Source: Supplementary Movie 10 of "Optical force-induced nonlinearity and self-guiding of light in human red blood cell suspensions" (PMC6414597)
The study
The authors send a continuous-wave laser beam through suspensions of human red blood cells (RBCs) in isotonic, hypotonic or hypertonic buffer, and study how optical forces on the cells (a gradient force across the beam and a scattering force along it) relate to the propagation of the light.

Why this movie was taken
It belongs to a set of microscope videos of cell movement under a laser beam, recorded with different wavelengths, powers, objectives and buffers. Here the beam is 532 nm at 50 mW and the RBCs are in hypertonic buffer. Movies 9 and 10 share one caption giving NA 0.65 and 1.3; by order this should be NA 1.3 (100x oil immersion), but that pairing is not stated outright. Single greyscale panel from a CCD camera; no fluorescent marker is mentioned. The dashed green circle marks the position of the trapping beam. No clock or scale bar is printed, and the frame interval and the time the laser is switched on are not given.

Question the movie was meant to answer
How do RBCs in hypertonic buffer move, if at all, in and around the 532-nm beam position?

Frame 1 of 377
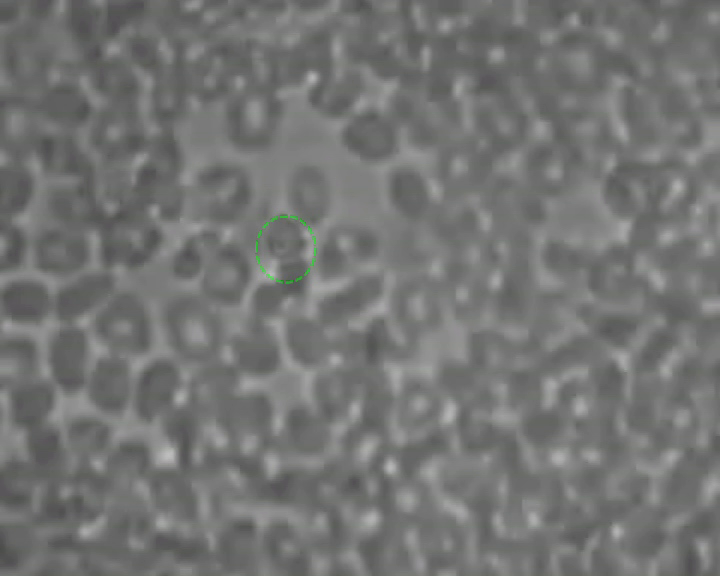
Human red blood cells are being filmed in salty buffer, to test whether light can pull them about. Each cell is a membrane bag of haemoglobin, without nucleus or motor machinery, held in shape by a flexible spectrin skeleton; it cannot crawl, so any movement must come from thermal motion, flow, neighbours or the beam. In hypertonic buffer, water is known to leave through aquaporins, shrinking the cell and concentrating its haemoglobin. That raises its refractive index above the buffer's, which should strengthen the gradient force drawing it toward the beam axis and the scattering force pushing it along the beam, while the thicker cytoplasm makes it harder to deform. Haemoglobin also absorbs 532-nm light, so local heating could contribute. The cells appear at the same scale as in the study's NA 0.65 recording and less than half that of its NA 1.3 recordings, so the beam is probably loosely focused, which favours pushing over holding.

The cells are now crowded and apparently layered, with scattered pockets of open buffer, one adjoining the beam position. Some keep a pale centre, consistent with a dimpled disc seen face-on; others are evenly dark ovals or short rods, probably tilted, edge-on or shrunken. At the beam position, a small rounded profile overlaps or abuts another dark body, with bright edges where they refract light. One frame cannot show whether these cells are already trapped or merely lie there, nor whether the laser is on.

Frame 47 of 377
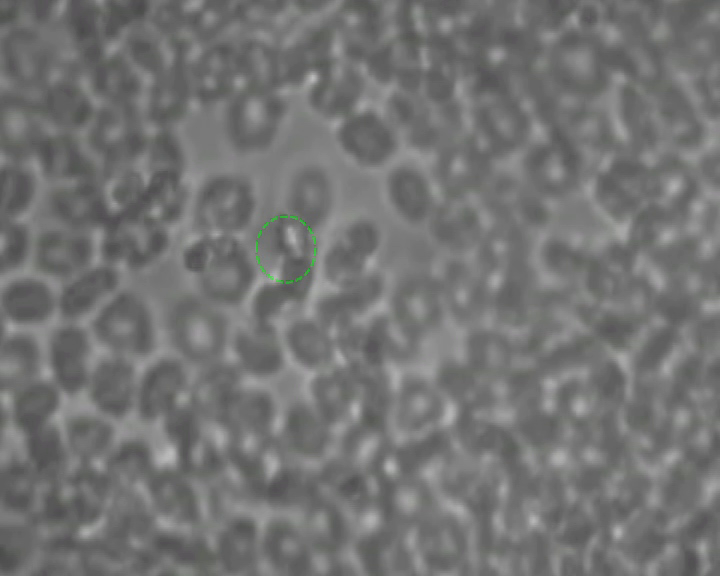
The cell at the beam position is changing its orientation or shape, while most of the surrounding layer holds its place. Its rounded profile gives way early on to an elongated one with a bright centre, which then narrows to a slanted streak, so the membrane and haemoglobin now bend light differently. It is probably tilting toward edge-on: in single-beam optical traps, disc-shaped red cells are turned until their plane lies parallel to the beam axis (PMC9867239). Folding, or sliding over the dark cell beneath, could look similar.

Close neighbours also shift: a small dark cell on one side moves slightly toward the beam and overlaps a larger disc with a pale centre, while one on the other side resolves into two overlapping lobes. No cells stream inward, and the open buffer persists, so any pull is local or hindered by crowding. A cell farther out on the first side has a knobbly rim, as crenated cells do in hypertonic buffer, although overlap with its neighbours could contribute. Distant outlines become crisper mainly as the recording's early compression clears, so that is not evidence that the cells changed height.

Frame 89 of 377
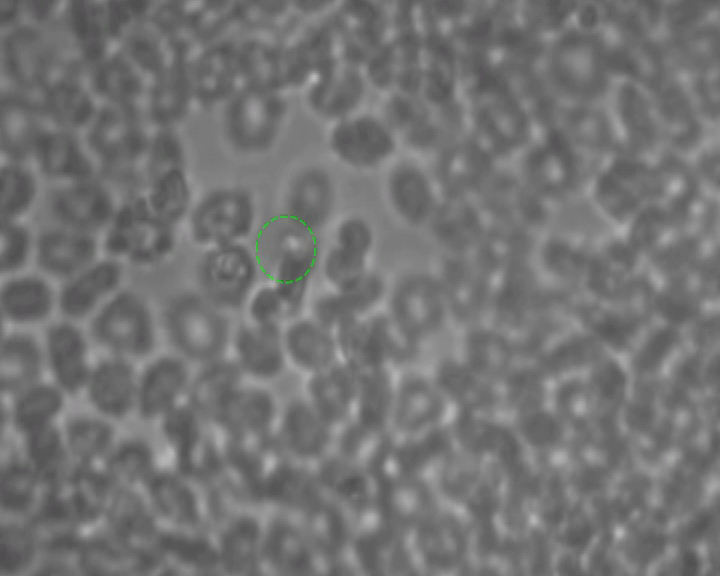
A few loose cells are now moving over a layer that mostly stays put, and the cell at the beam is losing its distinct profile. The small dark cell noted earlier keeps sliding toward the beam across the larger disc, changing from an elongated profile to a compact, rounded one with bright internal folds or edges. It has probably tumbled as it moved, and it lies on top of or beneath the disc, about one cell width short of the beam. Farther out on the same side, a knobbly cell and an elongated one in a cluster also shift toward the beam.

The gradient force could draw the nearer cell, but it should be weak several cell widths away. A large oval across the open buffer also creeps inward by a fraction of a cell width, so the motion is not confined to one side and a simple one-way drift is unlikely. Inflow driven by heat from light-absorbing haemoglobin is also possible.

At the beam, the bright streak shortens into a faint spot, leaving a dark body toward one edge. The cell may be turning further or leaving focus, as the scattering force could cause; stable trapping is still unproven.

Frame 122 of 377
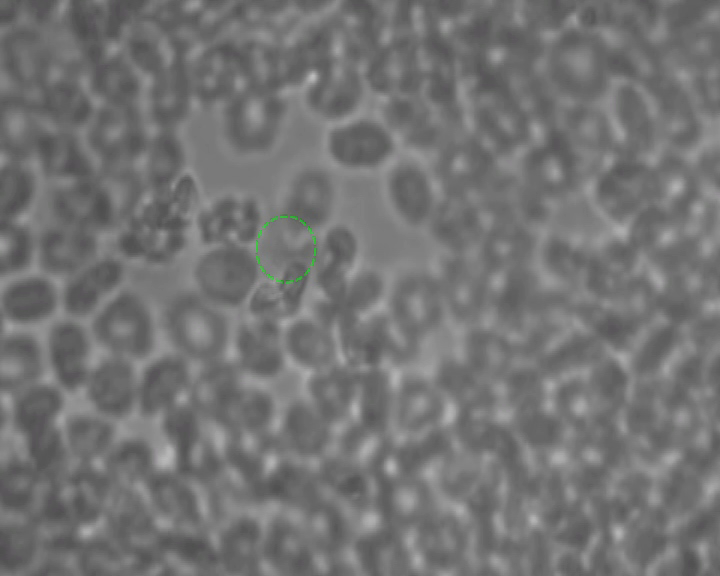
The small folded cell is now lost from view over the disc it had been crossing, while other loose cells on both sides creep toward the beam. Its bright folds fade until only the disc remains, in the same place as before and with its pale centre temporarily darkened. The folded cell has probably moved along the beam to another height and now shades the disc from out of focus, as the scattering force or circulating buffer could cause. The mark only shows the beam's position, so light outside it could still push a cell.

The two-lobed pair opposite shifts inward and becomes a curved, overlapping profile, and the cluster on the first side also edges closer. A pull toward the axis fits, but for the distant cluster, inflow driven by heat from light-absorbing haemoglobin is an alternative. The cell above the disc and the cluster become more knobbly, resembling the crenation known in hypertonic buffer, although overlap or refocusing could mimic this. Just below the beam, a compact cell flattens into a mottled profile.

The bright spot of the cell first seen at the beam fades to a faint crescent, and no cell settles there, so stable trapping remains unshown.

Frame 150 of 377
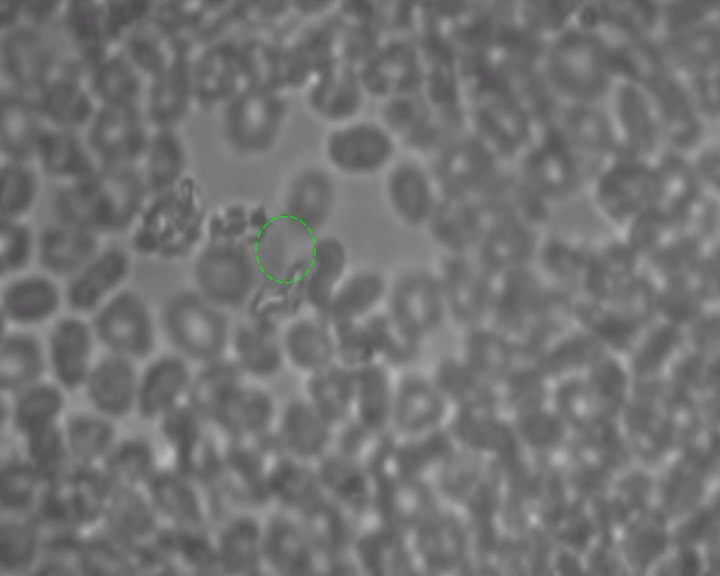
Loose cells on both sides keep converging slowly on the beam, but they gather around it rather than settling in it. The knobbly cell narrows as it advances, and its leading lobe reaches the beam's edge. The cluster behind it follows steadily over a largely stationary layer, and the curved cell opposite slides inward and along the beam's margin, becoming a smooth, evenly dark comma shape, probably by turning or bending.

This continued two-sided approach fits optical attraction or heat-driven inflow; the cluster's distance still makes flow plausible. The knobs persist as their cells move while the adjacent disc stays smooth, which favours real crenation over a general focus change, although overlapping cells remain possible.

At the beam, the first cell's last bright crescent fades almost to the grey of open buffer, so that cell has probably left focus, perhaps pushed along the axis by scattering force, though its height cannot be seen. The second, darker cell that it overlapped is still there, straddling the beam's lower edge. It narrows into an upright profile with a bright tip by the end of the interval, probably because it too is turning edge-on.

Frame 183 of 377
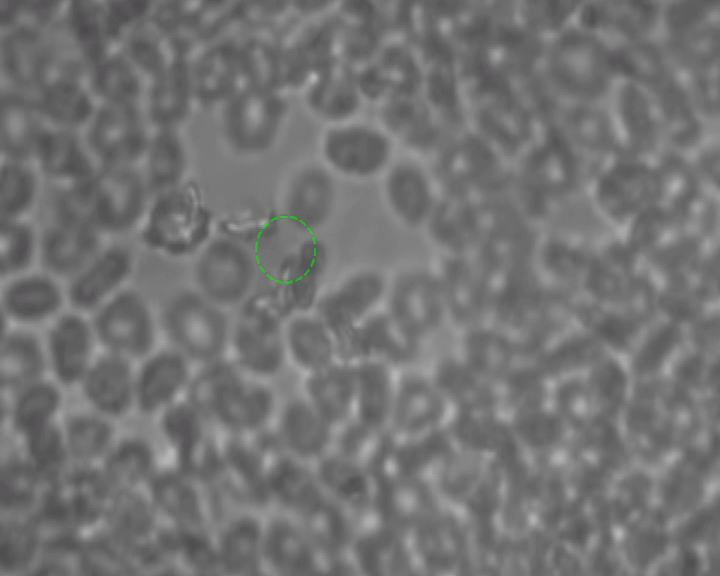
The cells nearest the beam are now crossing its edge, and they turn or deform as they do so. The comma-shaped cell slides inward until part of it lies inside the beam. There it comes up against the narrow, upright cell at the lower edge, whose core brightens and then dims, so the dark and bright patches belong to two cells side by side. On the opposite side, the knobbly cell steadily flattens into a thin bright streak pointing at the beam, probably by tilting edge-on or folding. Losing its knobs in this way does not argue against crenation, because a spiky disc seen edge-on would hide most of them.

The trailing cluster edges inward and, late in the interval, compacts into one rounded, rough-rimmed profile with a bright centre; its elongated member still shows as a bright streak at the upper rim, so it is probably two overlapping cells. Below the beam, the mottled cell splits into finer streaks and a neighbour becomes wrinkled.

Most surrounding cells stay put, so bulk drift is unlikely. Optical pull could act on the cells at the edge, while heat-driven flow could still help bring in the distant ones. No intact cell is held at the centre.

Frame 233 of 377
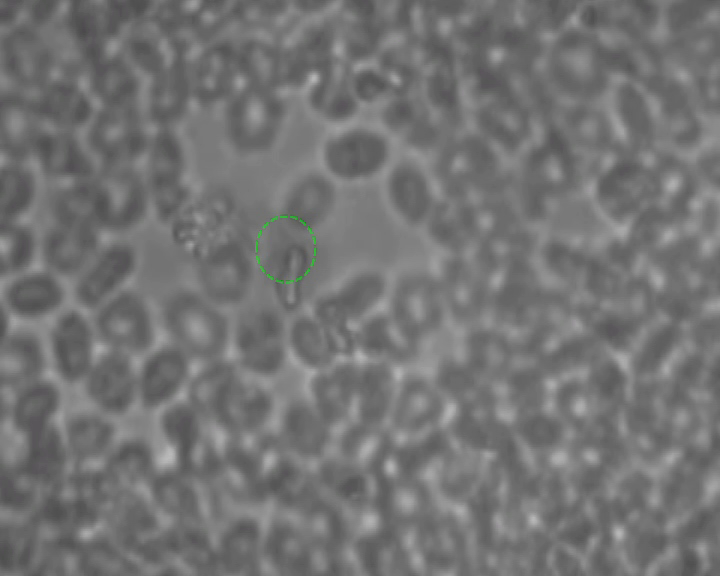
Cells reaching the beam's edge now drop out of view one after another, while another turns within the beam. The thin streak left by the knobbly cell, the mottled cell just below the beam and the narrow upright cell at its lower edge all fade by mid-interval. The layer around them remains visible, so a general focus change is unlikely; scattering force or circulating heated buffer has probably carried them to another height, although their exit along the axis cannot be seen. The authors' caption describes such loss as "self-cleaning" of the observed plane by a strong scattering force at 532 nm, but this view does not measure that force.

The comma-shaped cell slips farther inward and narrows into an upright, bright-centred profile extending from inside the beam past its lower edge. That fits a disc turning edge-on, as the cell before it appeared to do. It stays off-centre, so this is not clear trapping.

The trailing pair creeps inward over the stationary disc, its dark rim dissolving into many small, rounded bumps. This strengthens the case for crenation in at least one of the two: a spiculated surface seen at a new height or angle explains the pattern better than a few folds.

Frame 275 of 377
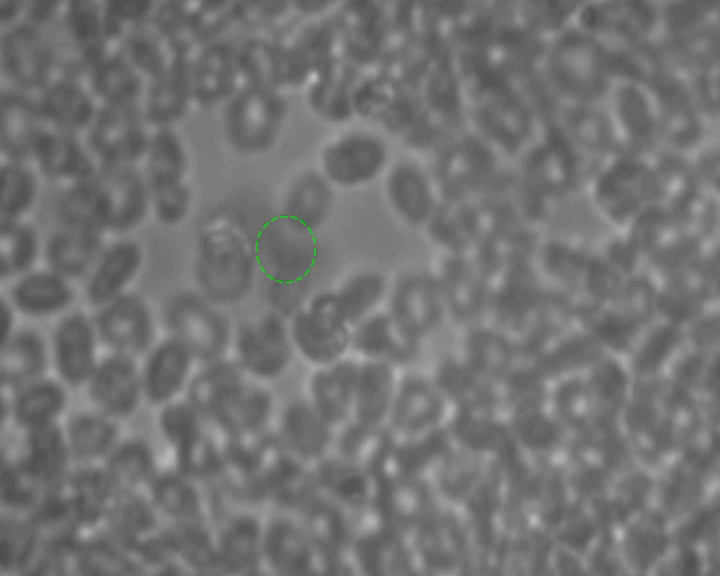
The beam region keeps drawing in loose cells without retaining them. The upright cell shrinks and fades inside the beam by mid-interval, its last bright tip below the edge goes soon after, and only faint shading remains. The neighbouring layer stays visible, so this repeated loss strengthens the case for cells being carried to another height by scattering force or heated buffer, rather than for trapping in this plane.

The bumpy trailing pair creeps inward across the stationary disc, its bumps merging into bright arcs over the disc's upper part; the cells are probably turning or changing height, so this need not mean that crenation has reversed. Below the beam, the streaky cell slides inward over an oval neighbour, and the two merge into one rounded, folded-looking profile.

Several ovals and rods farther out on the trailing pair's side also edge inward, as does the large oval across the buffer, while discs nearer the beam stay put, perhaps stuck to the glass. Motion four or five cell widths away is far for direct optical pull, so heat-driven inflow is plausible, with optical pull probably acting mainly close in. Crowded cells relaxing into the space just cleared could also move this way.

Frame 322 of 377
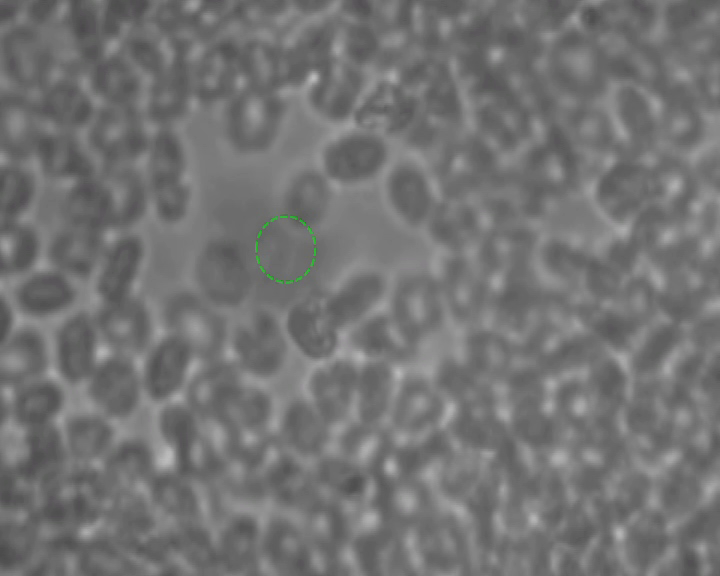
The trailing pair now leaves view before reaching the beam, over the same disc where the small folded cell was lost earlier. Its bright arcs shrink and are gone by about mid-interval, while the disc stays visible and becomes evenly dark again, as if shaded by cells just out of focus. Loss therefore extends beyond the marked position for a second time. Scattering force remains possible if the light spreads wider than the mark, as it would away from a focus; heated buffer circulating inward and then up or down would also fit. Broad, soft shading at and around the beam persists, consistent with cells gathering out of focus, though it cannot show whether they lie above or below.

Below the beam, the folded profile slims into a bean-like shape with a bright internal crease, uncovering part of the rod-shaped neighbour. Where an oval and a streaky cell lay side by side before, only one outline now remains, so one cell has probably left focus or lies directly over the other. Ovals on the trailing pair's side also inch inward, and one turns more upright, so slow inflow continues, still with no cell held in the beam.

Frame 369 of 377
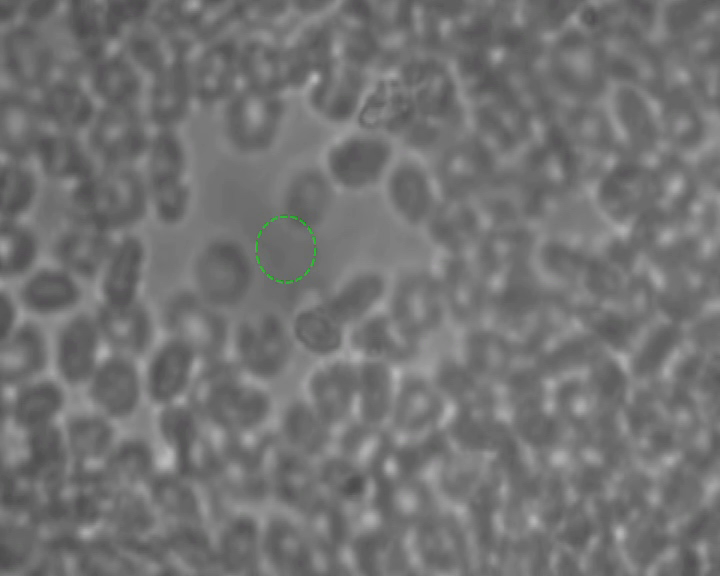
The folded cell below the beam stops advancing and draws into a compact profile, so inward transport is not uniform even close in. Its upper end retracts from the beam side, leaving only a faint bright patch, and its open crease becomes a closed inner ring against the rod-shaped neighbour. It is probably tilting, with its far end leaving focus, or curling into a cup; contact with the rod may hinder it. Earlier cells also shortened before vanishing, but this one remains visible.

The disc beside the beam stays put while its even shading gradually resolves into a dark rim and paler centre. The disc showed this dimple before other cells crossed it, so the shade is probably clearing as the out-of-focus cells move off, with no need for the disc itself to tilt. Ovals on that side still inch inward, whereas the large oval opposite slides mainly sideways and rounds up. This patchy motion fits weak heated-buffer circulation with local obstruction, or optical attraction of only the cells free to move; neither is proven. The beam stays empty in this plane, over persistent soft shading.

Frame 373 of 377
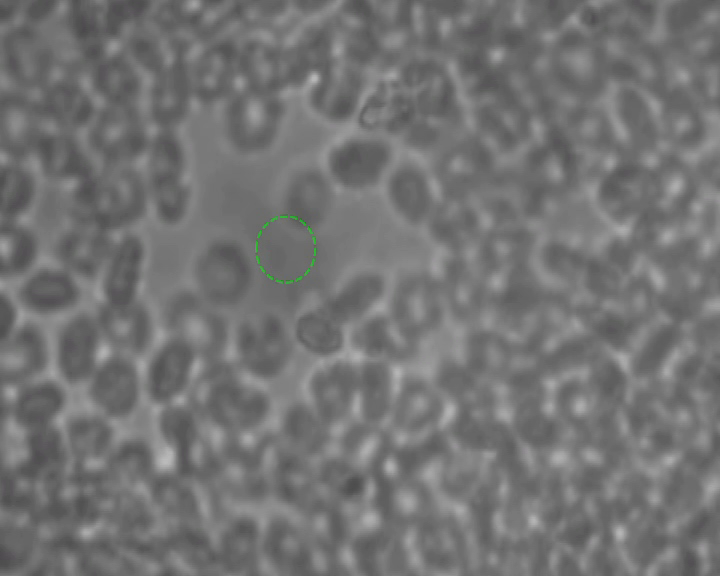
The compact cell below the beam keeps reorienting or changing shape without moving noticeably closer to the beam. Its tight inner ring spreads outward and partly merges with the rim, leaving a broader, more even interior. The cell is probably rolling toward face-on, or a fold in its membrane is opening; because the ring widens rather than tightens, the further curling I suggested earlier looks less likely. The flexible spectrin skeleton would allow either change, and a small height shift could contribute. The cell still touches its rod-shaped neighbour, which hardly moves, so contact may be holding it back while it turns.

The disc beside the beam and the surrounding layer show no clear change over these few frames, which is expected if transport is slow. The beam position remains without a cell in this plane, so the interval adds no evidence for stable trapping and cannot separate optical pull from heat-driven flow.

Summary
Human red blood cells have no motor machinery, so the beam, fluid flow, neighbours or thermal motion must move them. Hypertonic buffer is known to concentrate their haemoglobin, raising their refractive index and probably strengthening optical forces; haemoglobin also absorbs 532-nm light, so heating is possible.

In frame 1, a small cell overlaps a darker one at the beam position within a crowded layer. The small cell turns or deforms by frame 47 and has almost left view by frame 122; the darker one narrows at the beam's lower edge and fades by about frame 201. Loose cells creep inward on both sides before frame 89, turning or folding as they approach. A small folded cell is lost over a stationary disc outside the mark by about frame 110, and a knobbly cell's streak and a mottled cell by about frame 205. A comma-shaped cell enters the beam by frame 183 and fades by about frame 266, and a trailing rough pair vanishes over the same disc by about frame 298. Many neighbouring discs stay put. By frames 322–373, the beam lies in enlarged open buffer, distant ovals still inch inward, and one compact cell below the beam reorients without advancing.

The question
Loose cells move slowly toward the beam from more than one side, change orientation or shape, and leave the visible plane at or near it; many others barely move, including most of the crowded layer on one side. Frames 1–183 show the approach, frames 89–298 the successive losses, and frames 322–373 an empty beam position with slow movement farther out. No cell is held stably there in this plane.

Gradient attraction near the beam, followed by scattering-force transport along it, is plausible, and the authors' caption calls the result "self-cleaning" of the observed plane by strong scattering at 532 nm. The cells appear at the scale of the study's NA 0.65 recording, so this is probably the NA 0.65 movie, whose looser focus would hold cells less well. Heat-driven circulation could help explain distant motion. In a related study of sheep red cells, thermal effects were judged minimal but not excluded (PMC9391334). In the study's 960-nm, NA 0.65 movie, nearby cells also converge, but distant ones move less; the samples and powers differ, so this is only a hint of heating. Without laser timing, an off control or depth information, the cause and final destination remain unproven.

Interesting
1. Several moving cells look knobbly before vanishing, and another rough cell, still visible at frame 373, appears above the beam by frame 322. Spiky cells are already present away from other moving cells at the start of another 532-nm hypertonic movie from this study, so osmotic crenation is the likeliest cause, with moderate confidence; heat damage to spectrin or overlap could add to it. Three-dimensional imaging with a membrane dye and laser-off controls would test this.

2. The same disc beside the beam stays put from frame 1 to 373 while first one cell and then a rough pair fade over it. Each time its pale centre darkens and later returns, as if shaded by cells just out of focus. Adhesion to glass probably resists the pull, with moderate confidence; a different height is the alternative. Anti-adhesive coating and depth imaging could test this.

3. Ovals four to five cell widths away edge inward by about half a cell width, and one turns upright between frames 183 and 369. Shear from heat-driven flow, pushing by neighbours, or crowding relaxing into the cleared space could do this; confidence is low. Tracking small, non-absorbing tracer beads, then repeating at a weakly absorbed wavelength with matched optical force, would help separate flow from direct attraction.

